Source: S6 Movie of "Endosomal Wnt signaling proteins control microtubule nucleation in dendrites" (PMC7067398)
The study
The authors work on sensory neurons (mainly the class I neuron ddaE) in the body wall of living third-instar Drosophila larvae, and ask how microtubule nucleation is organised in dendrites, away from the cell body, and which proteins and organelles are involved.

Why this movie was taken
It is one of three movies pairing a marker of growing microtubule ends with a marker of early endosomes. The printed label reads Eb1-GFP Rab5-RFP, which matches UAS-EB1-GFP with UAS-Rab5-tdTomato (called RFP by the authors). No RNAi, mutation or injury is mentioned for it. Green: EB1, which binds the plus ends of microtubules while they grow and appears as moving spots (comets). Red: Rab5, an early endosome marker. Single merged panel of a dendrite branch point, live confocal imaging (Zeiss LSM800), 1 frame per second; the printed clock runs from 0 to 92 s. No scale given. Arrows added by the authors may appear: red for an endosome, white for a microtubule plus end.

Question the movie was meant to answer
How do EB1 comets behave relative to Rab5-marked endosomes at a dendrite branch point, and is there any spatial relation between the two?

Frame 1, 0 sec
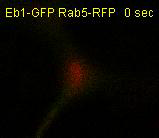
A dendrite branch point of a sensory neuron, probably the class I cell ddaE, holds a concentrated pool of Rab5-marked early endosomes while its microtubules keep turning over around it. Rab5 is a GTPase on the membranes that receive freshly internalised cargo. Its signal is a blurred patch centred on the junction where the branches meet and is much weaker along the arms; in this plane it could be one endosome or a tight cluster, and its true size cannot be read.

EB1 binds only the growing plus ends of microtubules, so a moving comet reports polymerisation and its direction. From other work, mature fly dendrites have mostly minus-end-out microtubules, so about nine in ten comets run toward the cell body (PMC3271965). These neurons do not rely on a centrosome, and γ-tubulin, the nucleating protein, is found at dendrite branch points, so new microtubules can start far from the soma. What holds nucleation there is the open question, and a stationary endosome is one candidate; the test is whether comets first appear beside it or merely pass through.

At this moment EB1 is only dim and diffuse, clearest along one arm and barely detectable in the others, probably largely a soluble pool. No distinct comet stands out, and a single frame cannot show growth or its direction.

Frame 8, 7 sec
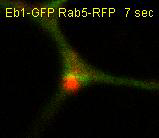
The branch point keeps one compact, Rab5-rich early endosome, or a cluster too tight to resolve, docked to one side where the narrow arm, dim in this plane, leaves the junction. Much fainter Rab5 patches deeper in the junction are probably small endosomes. The plane drifted out of focus and returned during this interval, so the overall brightening and sharpening is not recruitment of either protein.

EB1 is now visible along all three arms and is strongest in a short band against the endosome's junction-facing side, extending toward the mouth of the far arm, the one on the other side of the junction. That is where plus ends growing from, or past, the endosome would lie. Overlap at its edge may be only optical. The band could be a newly started microtubule, a comet arriving from an arm, or soluble EB1 in thicker cytoplasm. With one sharp time point, neither growth nor origin can be read; the band's next movement will help separate these.

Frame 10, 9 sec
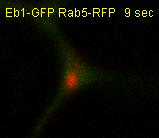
The main Rab5 endosome stays docked at the same corner of the branch point, while EB1 gives no comet that can be followed. The band that lay against the endosome at 7 s is weaker and more spread out a second later, when EB1 instead lines the junction's edges into the broader arm and the far arm, and it is lost by 9 s. A plus end growing away, a catastrophe that shed EB1, or a simple change of focus would all fit, so the band supports neither nucleation at the endosome nor passage past it.

Focus is the likeliest cause of the overall fading at 9 s, since both markers dim together and the arms fade unequally. The narrow arm beside the endosome, the dimmest at 7 s, now outlasts the far arm, so arm brightness reports depth and not microtubule growth.

A faint Rab5 spot just inside the junction persists through the interval, probably a small second endosome. Retention of both suggests anchoring, although two seconds is too short to show it.

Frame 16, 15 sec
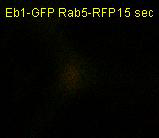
A growing microtubule plus end may lie against the main Rab5 endosome: at 14 s EB1 condenses into a small, bright spot on its junction-facing edge, partly overlapping the Rab5 signal. EB1 in the arms and Rab5 itself are dimming at that moment, so a general return of focus cannot explain this local gain.

Its origin is less clear. At 12 s an EB1 patch lay between the endosome and the mouth of the far arm, rather more than the endosome's width away. At 13 s only a weak trace of it remained, and at 14 s the spot was against the endosome. One plus end moving in from the far arm's side would give that order, so passage fits as well as a start at the endosome. The two patches cannot be firmly linked, because the 13 s signal is barely above the diffuse pool and the plane was shifting.

The endosome has kept its corner, which strengthens the case for anchoring. By 15 s both markers are lost to defocus, so the spot's growth and direction remain unknown.

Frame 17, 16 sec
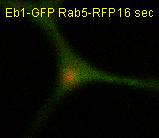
The endosome holds its place at the branch point, but the EB1 spot seen against it at 14 s cannot be followed into a growing microtubule. As the plane returns to focus, the main Rab5 compartment reappears at the same corner, where the narrow arm leaves. Its persistence through another loss of focus fits anchoring, though 16 s is still short.

EB1 is now spread smoothly through the junction and into the broader arm and the far arm, probably mostly as soluble protein, with no compact spot at the endosome's edge. The far arm carries slightly brighter EB1 along one edge near the junction and a diffuse patch farther out. Either could be a comet, but neither can be linked to the 14 s spot across the dark frame.

That plus end may have grown on, undergone catastrophe and lost its EB1, or still lie outside the plane. A start at the endosome remains only possible.

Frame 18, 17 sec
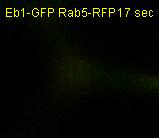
Neither the endosome nor the microtubules can be said to have changed, because the branch point has dropped out of the focal plane again: Rab5 and EB1 fade together within one second, far faster than a docked endosome would be expected to disperse or the soluble EB1 pool to be lost. The larva's body wall is probably moving, since the animal is alive.

EB1 survives best in the outer part of the far arm, beyond the diffuse patch seen there at 16 s. This could be a plus end growing away from the junction, which would be against the usual direction in these dendrites, where most comets run toward the soma, if the soma does not lie along this arm. More simply, the arm is tilted and its outer stretch is still nearest the plane. With no sharp comet in either frame, I would not link the two patches, and the second adds nothing for or against nucleation at the endosome.

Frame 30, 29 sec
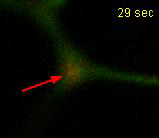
The early endosome is retained at the branch point: as the plane slowly returns from its dimmest point near 18 s, with another brief dip at 28 s, Rab5 reappears at the same corner, where the narrow arm leaves, and the authors now mark it with their endosome arrow. Nearly half a minute in one place makes tethering more likely than chance, perhaps to the cytoskeleton or the membrane, though these markers cannot say which. Rab5 still does not distinguish one endosome from a tight cluster.

EB1 recovers along the arms with the focus, so its rise does not report more polymerisation. The brighter outer stretch of the far arm stays put from 17 to 29 s, whereas a growing plus end should have moved visibly; this favours the tilted-arm reading over an outgrowing comet. EB1 is slightly raised on the endosome's junction-facing side at 29 s, on the side of the far arm, but it is still diffuse, so no plus end can be traced to or from it. Nucleation there remains untested, with the endosome now a clear reference point.

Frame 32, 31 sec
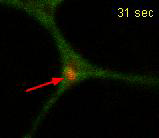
The early endosome is still held at its corner of the branch point. As the plane sharpens, its Rab5 signal tightens into one compact body, with a fainter Rab5 patch just inside the junction, probably the small second endosome seen earlier. Both reappearing in place after a long defocus strengthens the case for tethering.

EB1 now gathers into a plus-end-like spot beside the endosome. At 30 s it is a short band across the endosome's junction-facing side, reaching toward the mouth of the far arm; at 31 s it is a compact patch overlapping the endosome's rim on the side of the broader arm, with a weaker tail still pointing toward the far arm. This could be a plus end that started at the endosome, but a tip skirting it from the far arm's side would look the same, and soluble EB1 above or below the endosome could add to the overlap.

The far arm's outer stretch loses its advantage just as the junction sharpens, supporting the tilted-arm reading. Nucleation at the endosome remains unproven, but comets should now be easier to follow.

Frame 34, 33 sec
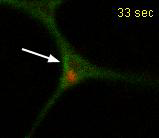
A microtubule plus end is probably growing away from the early endosome, the first in this movie whose movement can be followed. The EB1 that overlapped the endosome's rim on the broader arm's side at 31 s appears as a small spot just beyond it at 32 s, where the authors place their plus-end arrow. By 33 s it is a short streak along the dendrite's edge, pointing into the broader arm that leads to the next junction. The Rab5 compartment stays docked and separates from the EB1 signal, so the endosome is not being carried on the growing tip.

This makes the 31 s overlap more likely a real plus end than soluble EB1. No distinct comet approaches along the narrow arm beforehand, although weak EB1 lines that edge too. The far arm's side is less clear: the band at 30 s reached toward its mouth, so the tip could have crossed the junction past the endosome, and blur before 30 s hides any earlier approach. A start at the endosome and passage beside it both remain possible. Continued advance into the broader arm would confirm growth, although not its origin.

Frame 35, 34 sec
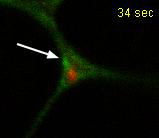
The microtubule plus end beside the early endosome is probably still growing. EB1 has gathered from the thin streak at 33 s into a shorter, brighter comet on the same dendrite edge, just where the broader arm leaves the junction. The arm beyond it gains no comparable EB1 and the arm on the far side of the junction dims, so a general return of focus does not explain this gain. It makes a real EB1-loaded tip more likely than soluble protein.

The advance itself is not convincing over this second. The authors' arrow moves a little farther toward the arm, but the comet's front does not clearly pass the end of the earlier streak, and the endosome and junction shift slightly too.

The Rab5 compartment keeps its corner while weaker EB1 trails from the comet back along its flank. That trail fits a microtubule that started at the endosome or one that passed it, so the origin remains open.

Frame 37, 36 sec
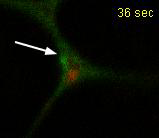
The microtubule plus end at the mouth of the broader arm probably remains in a growing state, although it gains little ground. EB1 dissociates within seconds when growth stops, so a catastrophe or long pause should have removed the comet. Instead, the comet weakens into a streak at 35 s and is compact again at 36 s, on the same dendrite edge. Rab5 and EB1 in the far arm dim meanwhile, so the persistence of this local EB1 is not explained by better focus.

The gap between comet and endosome widens only slightly, and the dendrite wall shifts as well, so slow growth cannot yet be separated from tissue movement. The authors' arrow advances more than the comet does.

The main endosome stays docked, with EB1 still running from the comet toward its flank, consistent with a microtubule anchored or started there but equally with one passing by. Fainter Rab5 is clearer just inside the junction at 36 s, probably the small second endosome returning to the plane.

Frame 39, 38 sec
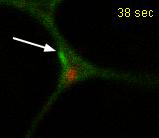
The microtubule beyond the early endosome is very probably still polymerising, with its plus end heading away from the endosome into the broader arm. After a dip in focus at 37 s that dims both markers, EB1 returns at 38 s as a sharp, elongated comet on the same dendrite edge, much brighter than at 36 s, while Rab5 regains only about its earlier strength. Focus therefore helps but probably does not account for all of the gain.

The comet's front now lies slightly farther into the arm, by more than the endosome's own small shift, which supports the slow growth that tissue movement obscured before. EB1 tapers back toward the endosome, as expected where tubulin behind a growing tip hydrolyses its GTP and EB1 lets go.

The endosome stays at its corner, separated from the comet's bright part. The taper gives the growth direction, but still does not distinguish a start at the endosome from passage beside it.

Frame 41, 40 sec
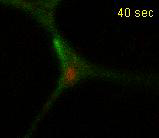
The microtubule plus end is now clearly growing away from the early endosome. The EB1 comet advances in both successive seconds along the same edge of the broader arm, covering more than the endosome's width in total, while the Rab5 compartment shifts only slightly. That settles the doubt about tissue movement: the tip is polymerising, and the endosome stays behind at the branch point.

The tip moves faster than between 33 and 36 s, so the microtubule may have passed from slow or interrupted growth into steady elongation, although poor focus could have hidden earlier progress. By 40 s EB1 forms a longer, fainter streak tapering back toward the endosome. Rab5 and the far arm also dim, so the fading does not show EB1 loss or approaching catastrophe.

If mature minus-end-out polarity holds here, the broader arm probably leads toward the soma, but the frames do not show where the soma lies. The growing end is now separate from the endosome, but its origin there remains inferred from the 31 to 33 s sequence.

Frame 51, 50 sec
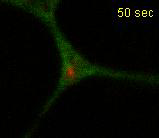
The microtubule plus end very probably keeps growing away from the early endosome, but much more slowly than at 38 to 40 s. The comet lengthens into a fainter streak by 42 s, its front a little farther into the broader arm, then becomes indistinct. At 46 s a compact EB1 spot reappears only slightly beyond that front, near the narrow middle of the arm; it is brighter and farther on at 47 s, weaker and farther again at 48 s, and a faint trace reaches the mouth of the next junction at 49 s. Steps in one direction fit slow growth or a pause followed by renewed elongation of the same tip, and they argue against a comet moving inward. A second plus end on the same track cannot be excluded, because the spot is lost for about three seconds.

EB1 also brightens where this arm meets the next junction at 43 s. The tracked tip would have needed a sudden leap to get there, so this is probably another comet or thicker cytoplasm in focus.

By 50 s EB1 is diffuse, although the arms and Rab5 remain visible, so the tip may have stopped growing or left the plane. The endosome is still docked, with no new comet convincingly starting there.

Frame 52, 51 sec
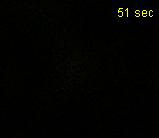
Neither the endosome nor the microtubules can be read in this second, because the whole branch point disappears from view: Rab5 and the diffuse EB1 in every arm go together. A docked endosome and a soluble protein pool would not both be lost within one second, so the larva's body wall has most likely moved the dendrite out of the focal plane, more completely than in the earlier dips. The faint texture left after brightening is too weak to count as signal from either marker.

The last readable state is therefore that at 50 s, with the main endosome at its usual corner, faint Rab5 just inside the junction, probably the small second endosome, and EB1 diffuse. The fate of the plus end that grew into the broader arm stays open. Any comet seen when focus returns could have started or arrived unseen, so its first position alone would not show where it was nucleated.

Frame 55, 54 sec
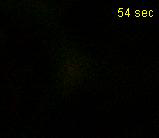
The early endosome is very probably still held at the branch point. The dendrite passes through its darkest moment at 52 s, then both markers return together at 53 and 54 s as the body wall brings it back toward the focal plane. Rab5 reappears as a single patch at the junction, with none detectable along the arms, which is where a tethered compartment should be. The signal is too faint and coarse, though, to confirm that it is the same corner or to separate the main endosome from the small one.

EB1 returns as a weak, smooth signal across the junction and into the arms, probably mostly the soluble pool. Its spread from 53 to 54 s follows the improving focus, so it does not report new polymerisation. No comet can be recognised, either beside the endosome or in the broader arm, so the fate of the earlier plus end remains unknown and nucleation at the endosome gains no new evidence.

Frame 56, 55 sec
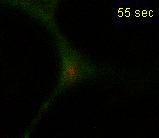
The early endosome has stayed docked through the latest loss of focus. As the dendrite returns toward the focal plane, Rab5 resolves into one compact body at the corner of the junction where the narrow arm leaves, confirming the position that was too coarse to judge at 54 s. An endosome carried by a motor would probably have left the corner during the dark seconds, so tethering gains support. The small second endosome cannot be separated yet.

EB1 reappears smoothly through the junction and the broader arm, probably mostly the soluble pool, since it rises together with Rab5. No comet remains on the edge where the earlier plus end grew; it may have stopped, moved on or still be blurred. The narrow arm holds a weak EB1 patch midway and a brighter one at its visible outer end. Either could be a plus end, but uneven focus along this tilted arm is as likely, and one frame shows no movement. EB1 does not concentrate at the endosome, so there is no new evidence of nucleation there.

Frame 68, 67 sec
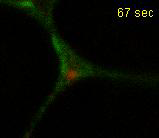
A second microtubule plus end grows away from the early endosome, and this is the best evidence so far that growth starts there. EB1 in the junction is diffuse from 55 to 57 s, only a weak patch marks the endosome's rim at 58 s, and by 59 s a compact comet touches the Rab5 compartment on the side of the broader arm. Its tail still meets the endosome at 61 s, and by 63 s its front is well along that arm's edge. Rab5 stays docked. A comet absent from the region for three or more frames before it appears is what others count as a new start (PMC11703082). The narrow arm is in focus and holds no clear approaching comet. The far arm is dim throughout, so a comet there could be missed, but one crossing the junction should have shown at 56 to 57 s.

The route repeats that of the first comet, suggesting that the site nucleates repeatedly or that a surviving microtubule regrows. After a focus dip at 65 s, a longer EB1 streak lies only slightly farther on, so growth probably slowed. EB1 beside the endosome at 67 s may be another plus end.

Another comet, in view from 59 s, approaches the next junction along a different branch. Both would be growing somaward if the soma lies beyond that junction's third arm, as minus-end-out polarity predicts.

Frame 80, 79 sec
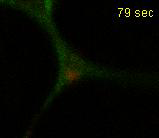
The microtubule that started beside the early endosome keeps growing across the next branch point and turns into its third arm, so one plus end has probably polymerised for about 20 s. Its EB1 comet advances from the broader arm at 67 s to the mouth of the next junction by 71 s, gains little ground at 73 s when it blurs, then is bright again at 75 s and enters the third arm by 79 s. That 73 s stall may be a brief pause or lost focus.

The other comet also moves toward that arm until it leaves the view near 71 s. This convergence supports the third arm as the somaward route. In other work on these neurons, kinesin-2 steers plus ends along existing microtubules at such turns, probably the mechanism here.

The endosome stays docked throughout. EB1 beside it at 67 s yields no comet, so my suggestion of another plus end there is not supported.

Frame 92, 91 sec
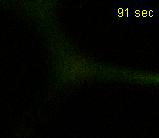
The early endosome shifts within the branch point during this interval, the first clear movement it makes. Between 79 and 81 s the main Rab5 body moves toward the mouth of the far arm by most of its own width while the dendrite's edges stay put; it has largely swung back by 88 s and is displaced again at 90 s. That suggests a loose tether or motor pulling within the junction, although two close bodies coming into focus in turn could look similar. It never leaves the branch point.

The microtubule that grew past the next junction probably keeps polymerising along the third arm: its EB1 is at the edge of view from 80 s. A bright signal persists there until 86 s, dipping with the focus at 85 s, and is mostly gone by 87 s. The tip may have slowed before leaving, or another comet followed it.

The endosome starts no traceable plus end. EB1 gathers inside the junction between the main endosome and the fainter Rab5 patch at 87 s, and between the endosome and the far arm at 88 s; both patches are gone by 89 s. EB1 in the narrow and far arms rises and falls in opposition, most clearly at 85 and 89 s, which suggests that they lie at different depths. The bright outer stretch of the far arm at 91 s is therefore probably focus, though an incoming comet is possible.

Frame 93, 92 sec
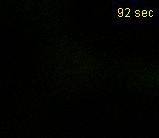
The branch point drops out of the focal plane as the movie ends, so neither the endosome nor the microtubules can be said to have changed. EB1 in the arms and Rab5 at the junction fade together within a second, as in the earlier dips that body-wall movement probably caused. Only a faint mixed trace of the two markers remains at the junction, too coarse to place the endosome.

The last clear EB1 lies at the visible outer end of the arm that was brightest at 91 s. It shrinks toward that end instead of advancing to the junction, which favours a tilted arm over an incoming comet, although one second is little to judge by.

The movie therefore closes with an early endosome held at the branch point whenever it could be seen, and two plus ends that grew from beside it into the same arm. That supports local nucleation near the endosome, but two comets could still be chance, and regrowth of an existing microtubule or unseen passage remains possible.

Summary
At this dendrite branch point, an early endosome marked by Rab5 stays within the junction while microtubules grow around it. EB1 binds only growing plus ends, so moving comets report polymerisation. Both markers vanish together during dips in focus (for example 17, 51 to 54 and 92 s), probably from body-wall movement, but Rab5 reappears at the corner where the narrow arm leaves, suggesting a tether. From about 80 s it shifts toward the far arm by most of its width and swings back by 88 s, so any tether is not rigid. Fainter Rab5 just inside the junction is probably a second, smaller endosome.

A first EB1 comet lay across the endosome's junction-facing side at 30 s, on its broader-arm rim at 31 s and just beyond it at 32 s. It stayed nearly in place until about 37 s, advanced clearly into the broader arm at 38 to 40 s, and was probably the spot that moved on slowly at 46 to 48 s. A second comet, just detectable at 58 s, touched the endosome at 59 s and had moved along the same arm by 63 s. It probably crossed the next junction at 71 to 77 s and entered the third arm by 79 s; EB1 remained at that exit until 86 s. That arm probably leads somaward, consistent with minus-end-out polarity, but the soma is not shown.

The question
The movie answers this partly. Two EB1 comets first became distinct at or beside the Rab5 endosome and grew away into the same arm, while the endosome stayed behind. The best evidence is 55 to 63 s, when the junction holds no comet for about three seconds before one appears touching Rab5 and moves off. The 30 to 40 s sequence is weaker: it follows a defocus, and the EB1 at 30 s reached toward the far arm, so that tip may have passed the endosome. This is a clear spatial relation and supports nucleation at or near the endosome. It does not prove it: an existing microtubule could regrow, and two events without a chance estimate are few. In other ddaE neurons most new plus ends in the main dendrite start at branch points and 63% of Rab5 puncta lie there (PMC11703082), so some coincidence is expected even without a causal link. EB1 patches at 14, 67, 87 and 88 s gave no traceable comet, and the one at 14 s may have come from the far arm's side.

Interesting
Both plus ends took the same edge of the same arm. This could mean that the nucleation site is oriented, that new microtubules follow an existing one, or that one stable microtubule regrows. The shared route is clear, but a bias is uncertain with two events. Longer recordings with a microtubule-lattice or minus-end marker (such as Patronin) could separate these.

The first comet barely advanced at 32 to 37 s, grew roughly ten times faster at 38 to 40 s, then slowed again at 41 to 46 s. The second moved off at a steady pace from the start and stalled only near the next junction at 71 to 73 s. Slow early growth is therefore not a fixed property of the site; variable growth or pausing of each tip is more likely. My confidence is moderate, because focus varied. Rapid z-stacks with kymographs of many comets would test it.

The main endosome stayed at the branch point for over 90 s while comets left without it, yet it moved within the junction near 81 s. A loose tether is likely; its partner is unknown. Tracking Rab5 after brief microtubule or actin disruption, or after dynein or kinesin knockdown, could identify it and show whether comet starts follow a displaced endosome.

